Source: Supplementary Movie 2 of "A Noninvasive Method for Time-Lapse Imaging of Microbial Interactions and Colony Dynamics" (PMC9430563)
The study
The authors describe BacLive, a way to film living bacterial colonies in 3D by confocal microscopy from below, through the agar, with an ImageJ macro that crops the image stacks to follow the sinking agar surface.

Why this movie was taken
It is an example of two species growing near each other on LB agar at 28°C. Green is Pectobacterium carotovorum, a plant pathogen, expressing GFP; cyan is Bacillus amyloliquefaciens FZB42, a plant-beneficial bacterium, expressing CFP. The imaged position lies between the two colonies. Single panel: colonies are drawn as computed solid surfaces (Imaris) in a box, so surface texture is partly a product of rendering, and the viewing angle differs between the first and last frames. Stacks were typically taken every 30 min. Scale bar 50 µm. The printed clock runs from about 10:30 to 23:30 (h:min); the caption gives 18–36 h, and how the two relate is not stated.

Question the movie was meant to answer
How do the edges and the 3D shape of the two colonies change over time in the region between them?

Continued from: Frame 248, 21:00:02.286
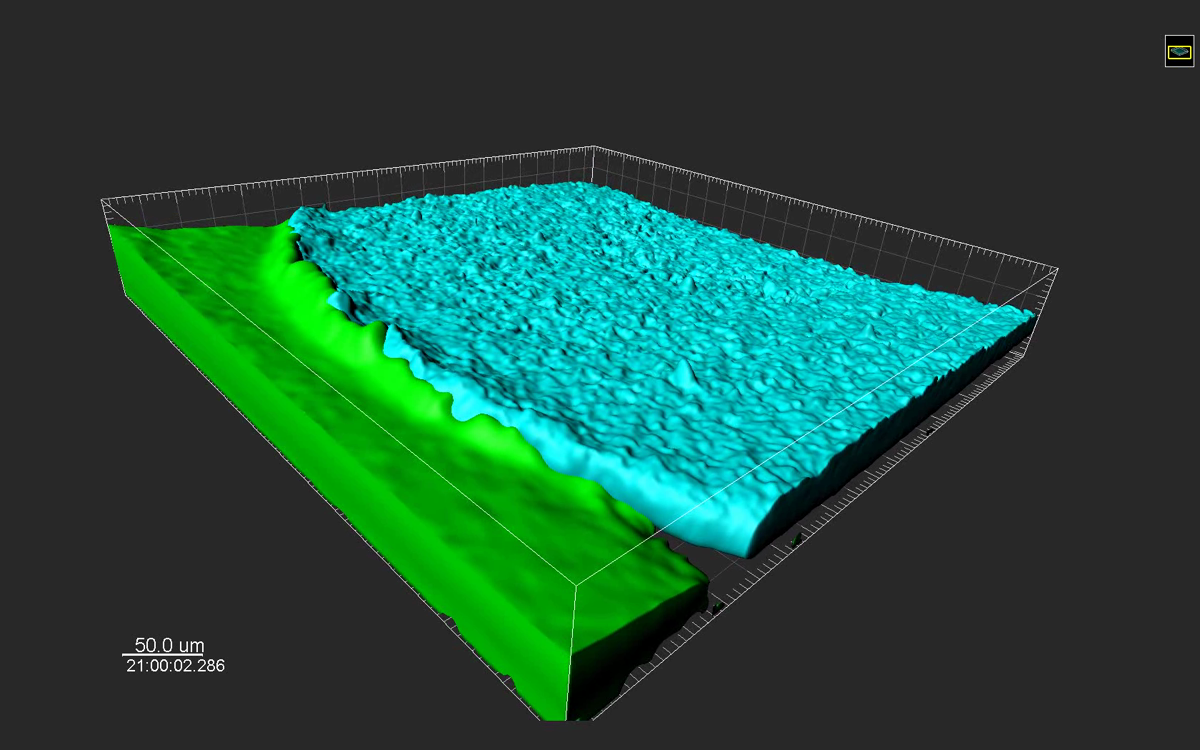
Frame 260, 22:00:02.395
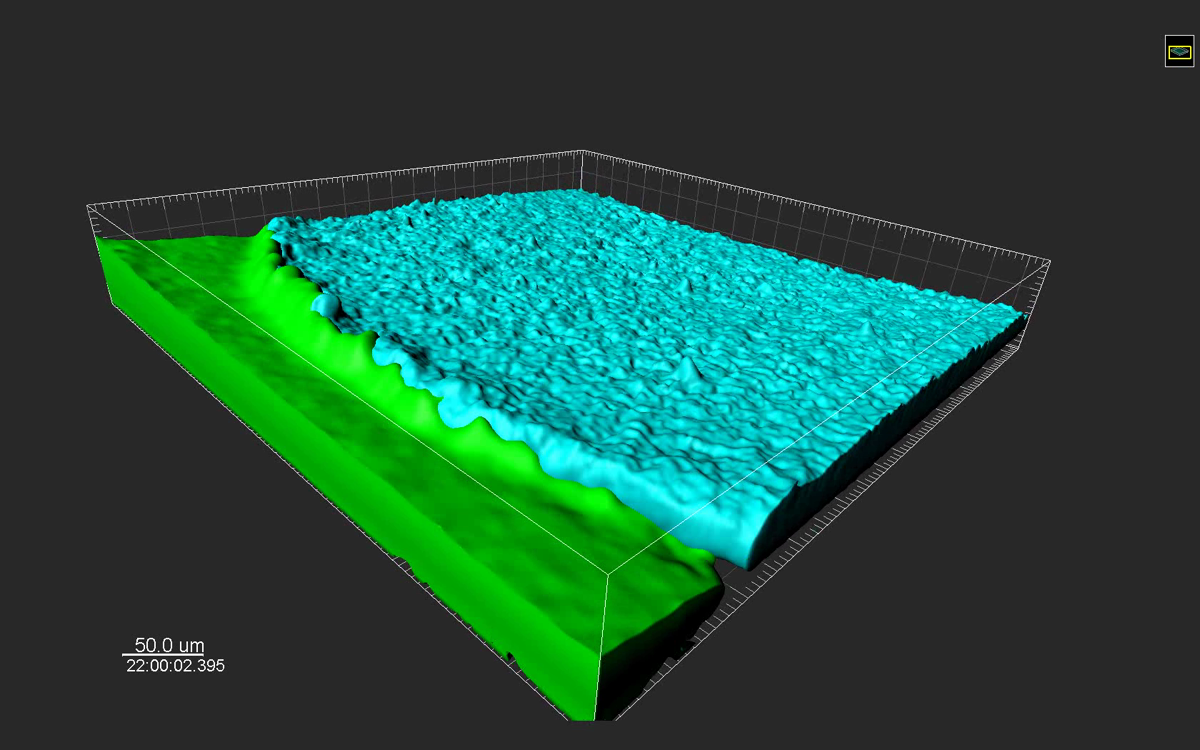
*Bacillus* has nearly sealed the last gap in the imaged volume. Its margin advances about 13 µm at the near cut, while *Pectobacterium*'s rim there slips back about 3 µm. Because the two edges are now almost parallel, this short advance carries the contact roughly 20 µm along the shoulder by 22:00, with *Pectobacterium*'s tongue filling out at the *Bacillus* foot as it arrives. The tongue is probably cells gathered by the moving margin; spreading in shared liquid is possible but not needed. No lasting bare zone remains, yet the contact comes from *Bacillus* growing in, so *Pectobacterium* could still be inhibited.

*Pectobacterium*'s ridge extends along the newly joined shoulder, again as expected if its cells are pushed up. At the crest, *Bacillus* lobes become rounder and the scallops sharper; the CFP knob stands out more, so a distinct bright cell or small cluster at the front is likely.

The GFP speck seen deep beside the *Bacillus* cut face fades by 21:30, favouring noise over invasion beneath it.

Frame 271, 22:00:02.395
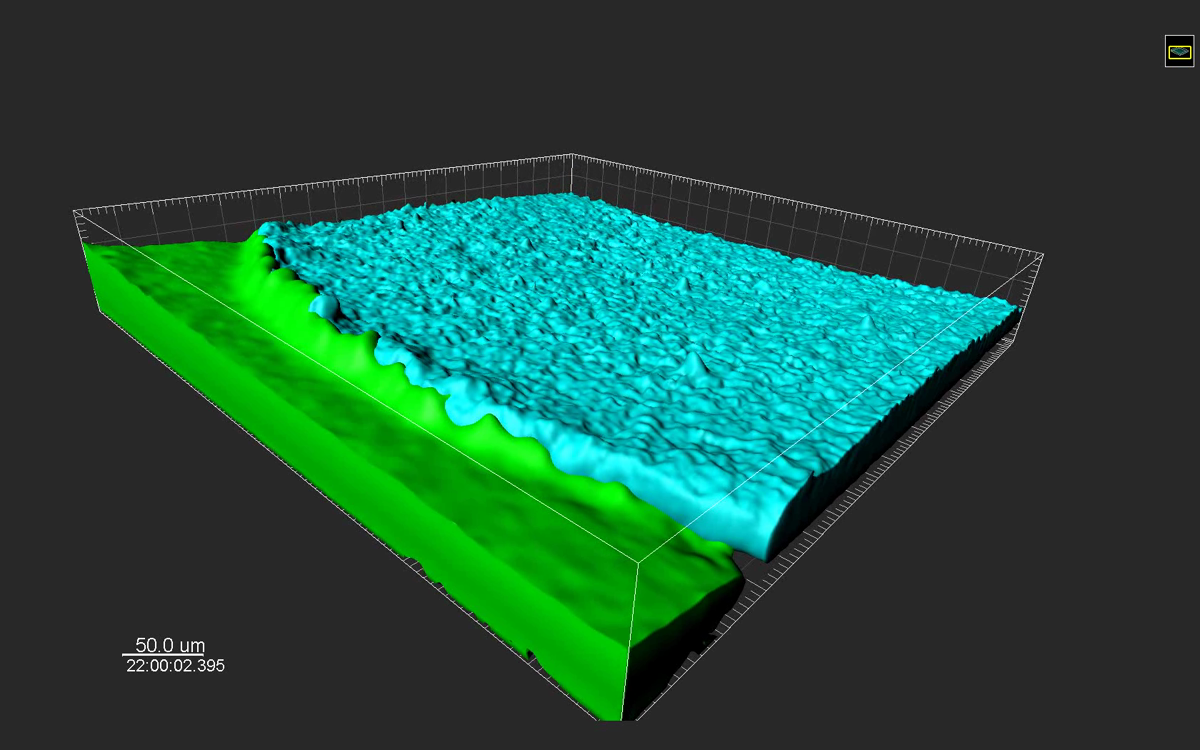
Neither colony grows or retreats here: the clock stays at 22:00 and the same two cell masses are only turned, so this tests the last readings.

A narrow strip of apparently bare agar, about 14 µm wide, still separates the two rims at the near cut from both angles, while *Pectobacterium*'s tongue meets the *Bacillus* foot just behind it. The near-complete seal is therefore not just *Bacillus* hiding the gap. The strip lies inside *Pectobacterium*'s starting line, so thin or dim cells may still occupy it undetected.

The scalloped border also holds, with *Bacillus* lobes fitted between *Pectobacterium* mounds, consistent with an uneven *Bacillus* front pressing into heaped cells. The CFP knob stays at the *Bacillus* margin. *Bacillus* also carries a small conical peak on its plateau, seen since about 20:00 in the same place; in the companion film of raw fluorescence, scattered bright CFP cells are present, so a bright cell exaggerated by the surface calculation is the likeliest cause.

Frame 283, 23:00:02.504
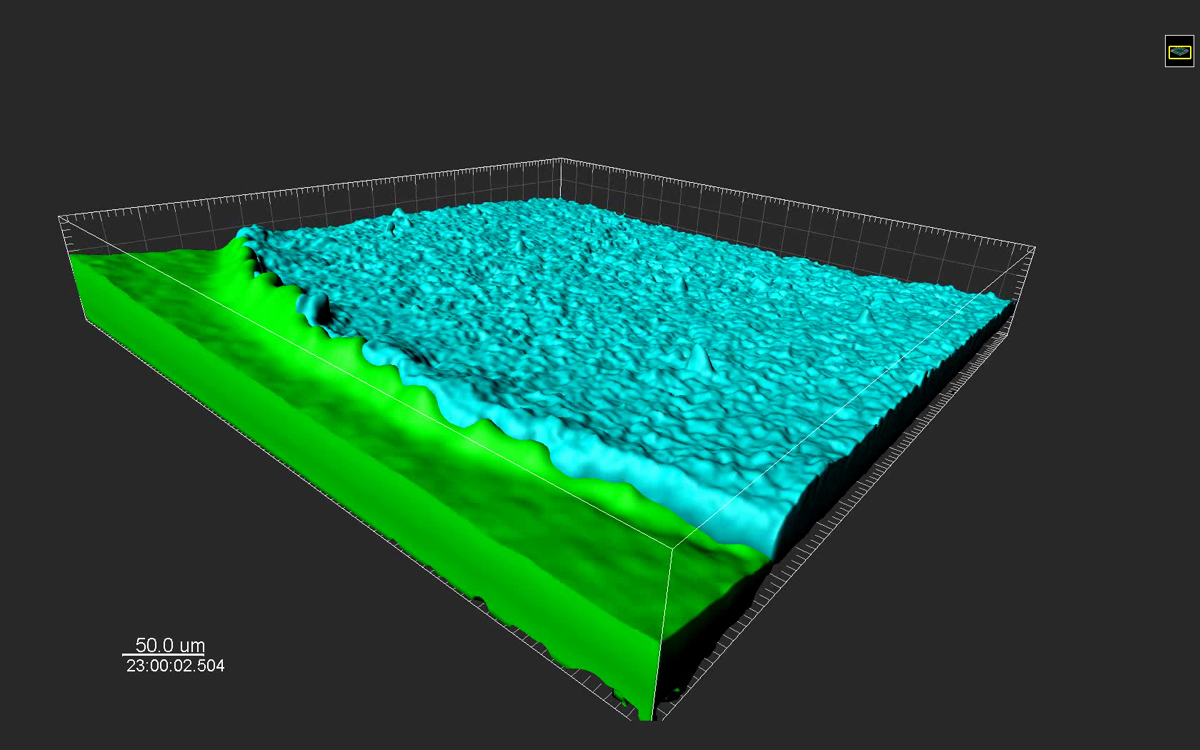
*Bacillus* closes the last sliver, and the two species now meet along the whole border in the imaged volume. Contact comes within a few micrometres of the near cut by 22:30 and reaches it by 23:00. *Bacillus* supplies this, moving about 10 µm while *Pectobacterium*'s rim stays within about a micrometre of its place. The near-cut contact lies about 30 µm inside the line *Pectobacterium* held at the start, and its rim rests near the level of the *Bacillus* base, so the seal probably reaches the agar. No exclusion zone persists, but only because *Bacillus* has grown in.

At the older border, several *Bacillus* lobes project less by 22:30, and by 23:00 *Pectobacterium*'s ridge is smoother and more continuous in front of them. *Pectobacterium* cells are probably being pushed into the spaces between mounds or up around the lobes; the changing view may add to this. The interlocking is therefore not steadily deepening, and neither species is visibly layered over the other.

The *Bacillus* peak persists at both later times, as a fixed bright cell would.

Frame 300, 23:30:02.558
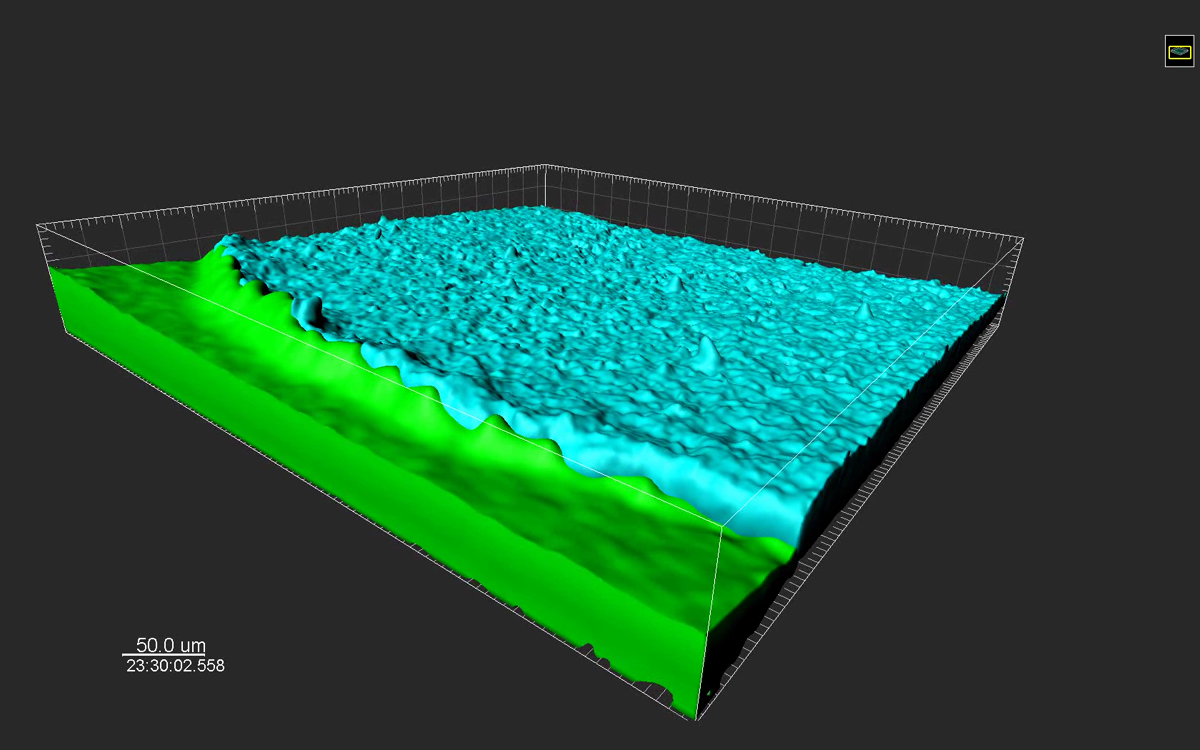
*Bacillus* keeps advancing after the gap has closed: in this half hour its foot moves about 6 µm further at the near cut, the same pace as before, so full contact has not stopped it. *Pectobacterium* forms a small rounded lip against that foot, as cells would if pushed up there, as along the older border.

Beside the shoulder, *Bacillus* lobes bulge a few micrometres further between *Pectobacterium* mounds, and those mounds stand out more sharply, so the smoothing I noted at 23:00 was local or temporary. The *Bacillus* peak keeps its place.

Overall, *Bacillus* advanced about 160 µm at the near cut, some 12 µm an hour, and its crest moved roughly 100 µm into ground *Pectobacterium* had held. *Pectobacterium*'s near rim drew back about 30 µm, and its detected body sank into a low slab with a ridge at the border. *Bacillus* kept a plateau about 20 µm thick near the front, with a steeper margin. Whether *Pectobacterium* cells were pushed aside, buried or killed remains unresolved.

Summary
*Bacillus* advances and *Pectobacterium* gives ground. At clock 10:30 the colonies touch, or nearly touch, only at the crest of the *Bacillus* bulge. From then on the *Bacillus* margin moves steadily, about 12 µm an hour at the near cut (some 160 µm in 13 h), while pits in its interior stay put, so growth or movement is at the rim. *Pectobacterium*'s free rim holds its line until about 13:30, then its detected edge draws back about 30 µm. *Bacillus* therefore closes the gap alone: contact reaches the far end of the imaged volume by about 14:00 and the near cut by 23:00.

Contact does not stop *Bacillus*. Its crest moves roughly 100 µm into ground *Pectobacterium* had held, at about 10 µm an hour at first and about 6 late. *Pectobacterium* forms a raised ridge along the border from 12:00, probably pushed up by the moving front, and from 21:00 the border is deeply scalloped. No layer of one species is seen on top of the other. Nutrients, secretions and cell death were not measured.

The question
The movie answers most of this once the turning view is corrected with the drawn box. On the edges, *Bacillus* advances and *Pectobacterium* does not, as 10:30, 15:00, 18:00, 21:00 and 23:30 show. The border changes from a point of contact to a continuous, scalloped line.

On 3D shape, *Bacillus* stays about 20 µm thick near the front, but its margin steepens: full height is reached about 40 µm behind the foot at 10:30 and about 10 µm behind it from 16:00 on. The side farthest from *Pectobacterium* sags. *Pectobacterium* changes from a wedge taller than the box to a low slab with a ridge at the border; its detected top at the far cut falls by at least 25 µm. *Bacillus* keeps its level, so a crop shift is not the cause. Thinning cannot be separated from fading GFP, which drops about sixfold in the companion 2D film.

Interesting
First, *Bacillus* takes occupied ground. In the companion film the *Pectobacterium* body away from the border hardly shifts, at least until about 18:30, so its cells are not displaced as a block. They may be ploughed into the ridge, buried or lysed. I am sure of the movement, not of their fate. A dead-cell stain, a constitutive second *Pectobacterium* label and single-cell tracking would test this.

Second, no bare zone lasts, although another *B. amyloliquefaciens* strain made clear inhibition zones on *Pectobacterium* lawns (PMC6616379). Contact made by *Bacillus* growing in does not exclude inhibition; *Pectobacterium*'s standing rim and falling GFP would fit it, as would starvation or bleaching. Each colony alone is the needed control. An FZB42 *sfp* mutant lacks the lipopeptides and polyketides but still makes bacilysin (PMC4517070), so a mutant lacking both would be the better test.

Third, *Pectobacterium* heaps into a ridge and shows a tongue at the *Bacillus* foot. The tongue flickers and lies inside *Pectobacterium*'s starting line, so it is probably a thin layer gathered by the front rather than active spreading in shared liquid. Extra matrix could mimic part of the ridge. An inert moving barrier and nonflagellated *Pectobacterium* would separate these explanations.

